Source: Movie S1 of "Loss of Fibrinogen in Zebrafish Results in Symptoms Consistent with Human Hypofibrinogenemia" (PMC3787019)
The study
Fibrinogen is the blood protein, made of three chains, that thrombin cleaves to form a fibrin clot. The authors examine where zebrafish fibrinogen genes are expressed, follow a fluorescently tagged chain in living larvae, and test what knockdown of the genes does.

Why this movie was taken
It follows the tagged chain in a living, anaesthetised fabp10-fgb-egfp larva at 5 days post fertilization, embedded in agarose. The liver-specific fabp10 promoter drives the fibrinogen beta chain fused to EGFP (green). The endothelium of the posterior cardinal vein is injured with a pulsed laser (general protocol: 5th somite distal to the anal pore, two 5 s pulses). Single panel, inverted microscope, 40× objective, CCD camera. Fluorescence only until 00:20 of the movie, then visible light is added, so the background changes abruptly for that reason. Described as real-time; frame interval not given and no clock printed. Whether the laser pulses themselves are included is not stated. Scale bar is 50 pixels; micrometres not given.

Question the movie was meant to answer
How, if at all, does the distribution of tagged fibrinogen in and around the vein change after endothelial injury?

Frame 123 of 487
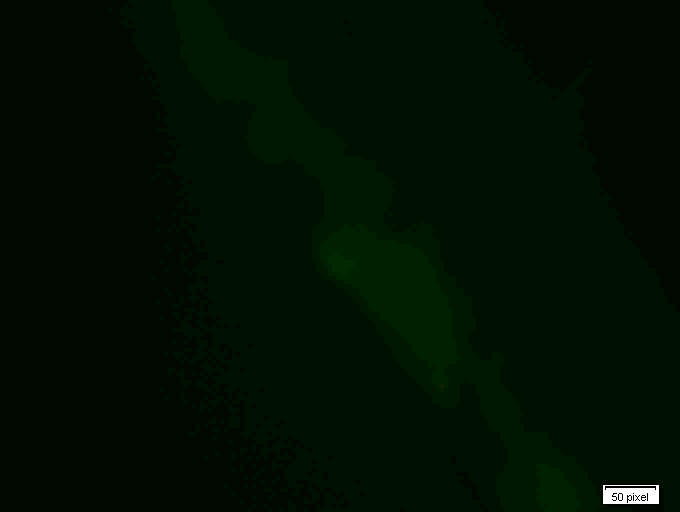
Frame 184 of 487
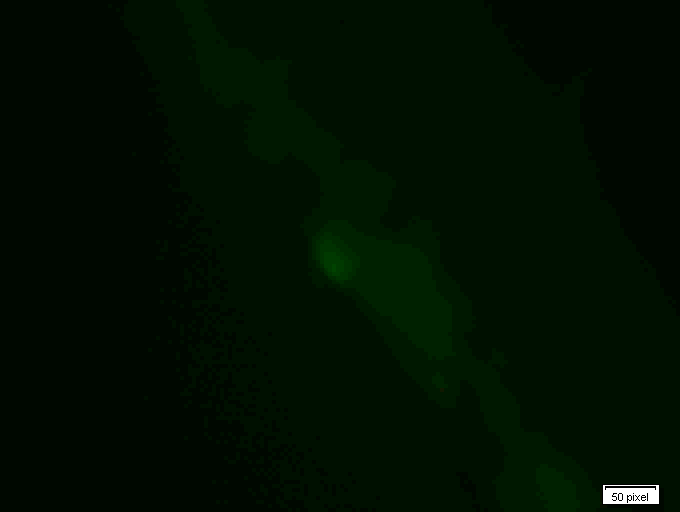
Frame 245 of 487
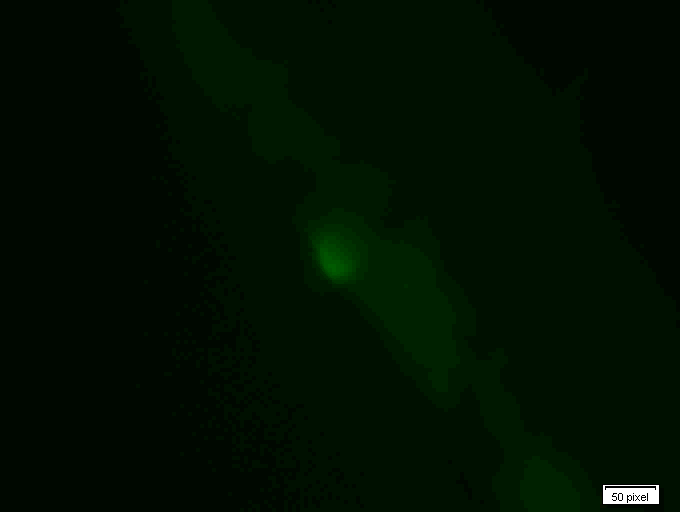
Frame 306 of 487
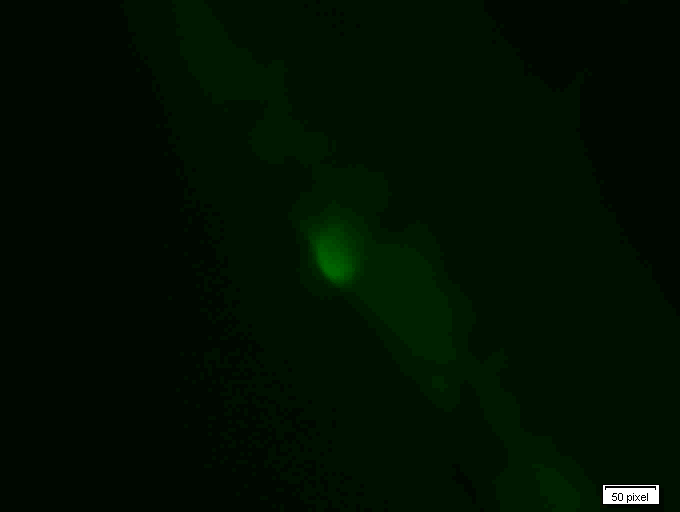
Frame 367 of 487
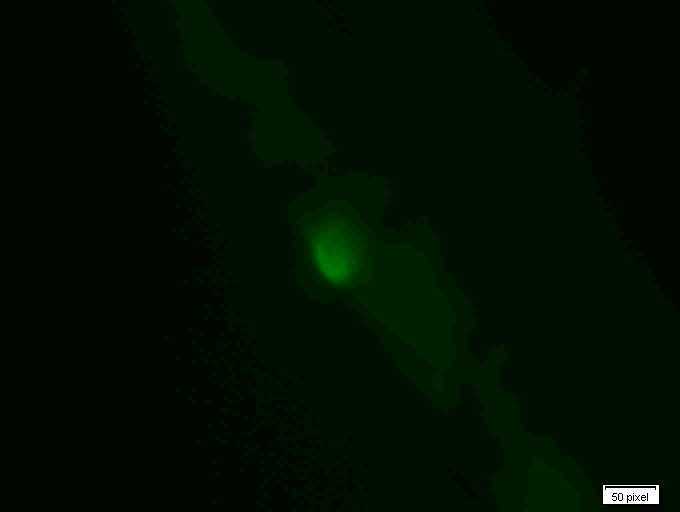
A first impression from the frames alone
Circulating tagged fibrinogen concentrates at one fixed site within seconds, with no second deposit along the band. Frames: a focus is distinct by about frame 112-123, stays in place and grows into a compact oval that far outshines the plasma band, while the rest of the band hardly changes. Knowledge: thrombin-generated fibrin at damaged endothelium would do this, and antithrombin plus flow dilution would confine it. Inference: the liver-made fusion protein is probably assembled into clottable fibrinogen. The laser pulse and an uninjured control are not shown, so cause is not established.

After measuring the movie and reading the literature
Tagged fibrinogen piles up at one spot
In one live fish larva filmed around a laser injury of a vein, glowing clotting protein builds up over about 20 seconds at a single fixed spot on the vein wall, which is the clot the authors set out to film and already report.

Some tests that this claim needs cannot be run here. There is no thrombin block, plasma-tracer control, non-transgenic or uninjured larva, and the laser pulse is not in view. The evidence is one focus in one movie of one larva.

Clots form where thrombin turns circulating fibrinogen into fibrin. The movie was made to show that a liver-made, green-tagged fibrinogen chain joins a laser-induced clot, and the pixels agree. One spot on the body-margin side of the vein rises from about 22 to 110 grey before visible light is added, while band centre and muscle stay flat. Onset is a little earlier than first written: the disc leaves its baseline for good by frame 89, perhaps from about 65-80. The rate slows without a plateau. Saturation and drift do not explain it; one 3.65-px registration outlier stands alone.

Two parts must be narrowed. 'No second deposit' is true only for bright deposits: nothing elsewhere gains more than 6.4 grey against 75 at the focus, but artificial deposits of 8 grey or less were missed at 8 of 8 sites, and in the worst case 24 was needed. And 'grows' is mostly brightening. The area over a fixed level expands, yet the half-maximum outline is almost the same at frames 200 and 385. That also removes my earlier reading of growth skewed downstream.

In visible light the spot coincides with granular material at the wall, beside texture that changes between frames more than muscle does. This suggests an anchored mass with flow still passing. Its fixed outline speaks against spreading leak, and its gradual rise against a laser burn.

The first reader's mechanism is therefore only partly supported. Injury as cause rests on Fig. 2, which appears by eye to show this same field before and after. Thrombin dependence, fibrin as opposed to fibrinogen held on thrombocytes, and confinement by antithrombin or dilution are untested. Calling the faint band plasma is uncertain too: the authors say vessels show no fluorescence before injury, yet a faint band is visible in frame 1 and Fig. 2e.

The paper reports the finding in its abstract, text, Fig. 2 and movie legend; Fig. 3 and 4 concern other experiments. Zebrafish fga mutants fail to form occlusive thrombi after the same injury, and in mice the fibrin curve and thrombin test have been done. What is left is a time course from one larva. The finding is real, ordinary and already reported.

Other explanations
1. Fibrinogen bound to activated thrombocytes instead of polymerised fibrin. For: granular, cell-like material in visible light; nearly fixed size with rising brightness would fit label binding to a plug already present. Against: nothing in this movie separates the two. About 20-25%, and may contribute in any case.
2. Leak of plasma through the wound into tissue. For: a plasma tracer would brighten at a hole; no tracer control. Against: the half-maximum outline stays put and does not spread outwards over about 200 frames. Pigment on the margin side could hide leakage. About 4%.
3. Laser-made autofluorescence or burn. For: pulse not shown, and fixed size is what a burn would give. Against: steady rise over about 300 frames from near baseline, whereas a burn should be present at once. About 2%.
4. Display gain, focus or movement. Against: band centre and muscle flat, drift 0.4 px or less apart from one outlier window. Under 1%.
5. The broad band is autofluorescence or scatter, not plasma. The authors say fluorescence is not visible in vessels before injury, yet frame 1 and Fig. 2e show a faint band. Unresolved; it weakens 'outshines plasma' but not the focal rise.

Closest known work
PMC3787019 (opened): nearest; same movie and same conclusion. Left over: only the measured time course from one larva.
PMC7826895 (opened in passages): same PCV laser injury in zebrafish larvae, thrombocytes labelled instead of fibrinogen; fga-null larvae fail to occlude and hold few thrombocytes.
PMC6899896 (opened in passages): fluorescent fibrin and platelet accumulation over time after laser injury in mice; the authors attribute the unstable thrombi seen with hirudin to lack of fibrin. It has the thrombin test missing here, and reports that platelet thrombi still formed initially under hirudin.
PMC10561694 (opened in passages): injected FITC-human fibrinogen forms fibres on cancer cells in zebrafish larvae; laser clots made separately.
PMC2861630 (opened in passages): labelled fibrin(ogen) over mouse venous thrombi after FeCl3; localisation of label alone does not separate fibrin from bound fibrinogen (inference).
PMC5535176 (opened in passages): mouse laser thrombosis, loosely related.

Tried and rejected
Downstream-skewed growth: at fixed level 57 the outline extended to -34/+19 px along the vein and -28/+12 across, but the fixed-fraction outline is nearly unchanged from frame 200 to 385 and the centroid moves only about 1-2 px after frame 160. Rejected as growth; a static lopsided shape remains and may come from pigment or optics.
Second deposit: none found, but the search is blind to deposits of 8 grey or less and may miss up to 16.
Thin streak along the lower margin in difference images: it follows grey-step contours, blue on one side of the band and red on the other, and fits a 0.2-0.35 px shift and slight dimming.
Depletion of the band: not resolvable. Losses up to 6.7 grey occur elsewhere, within one grey step.
Early patches in the band centre are one-level flicker.
Pixel correlation as evidence of flow depends on contrast, so it was replaced by temporal SD.
Searches for later uses of the fgb-egfp line, including antithrombin mutants, found no open paper.
Rise after frame 397 excluded: visible light.

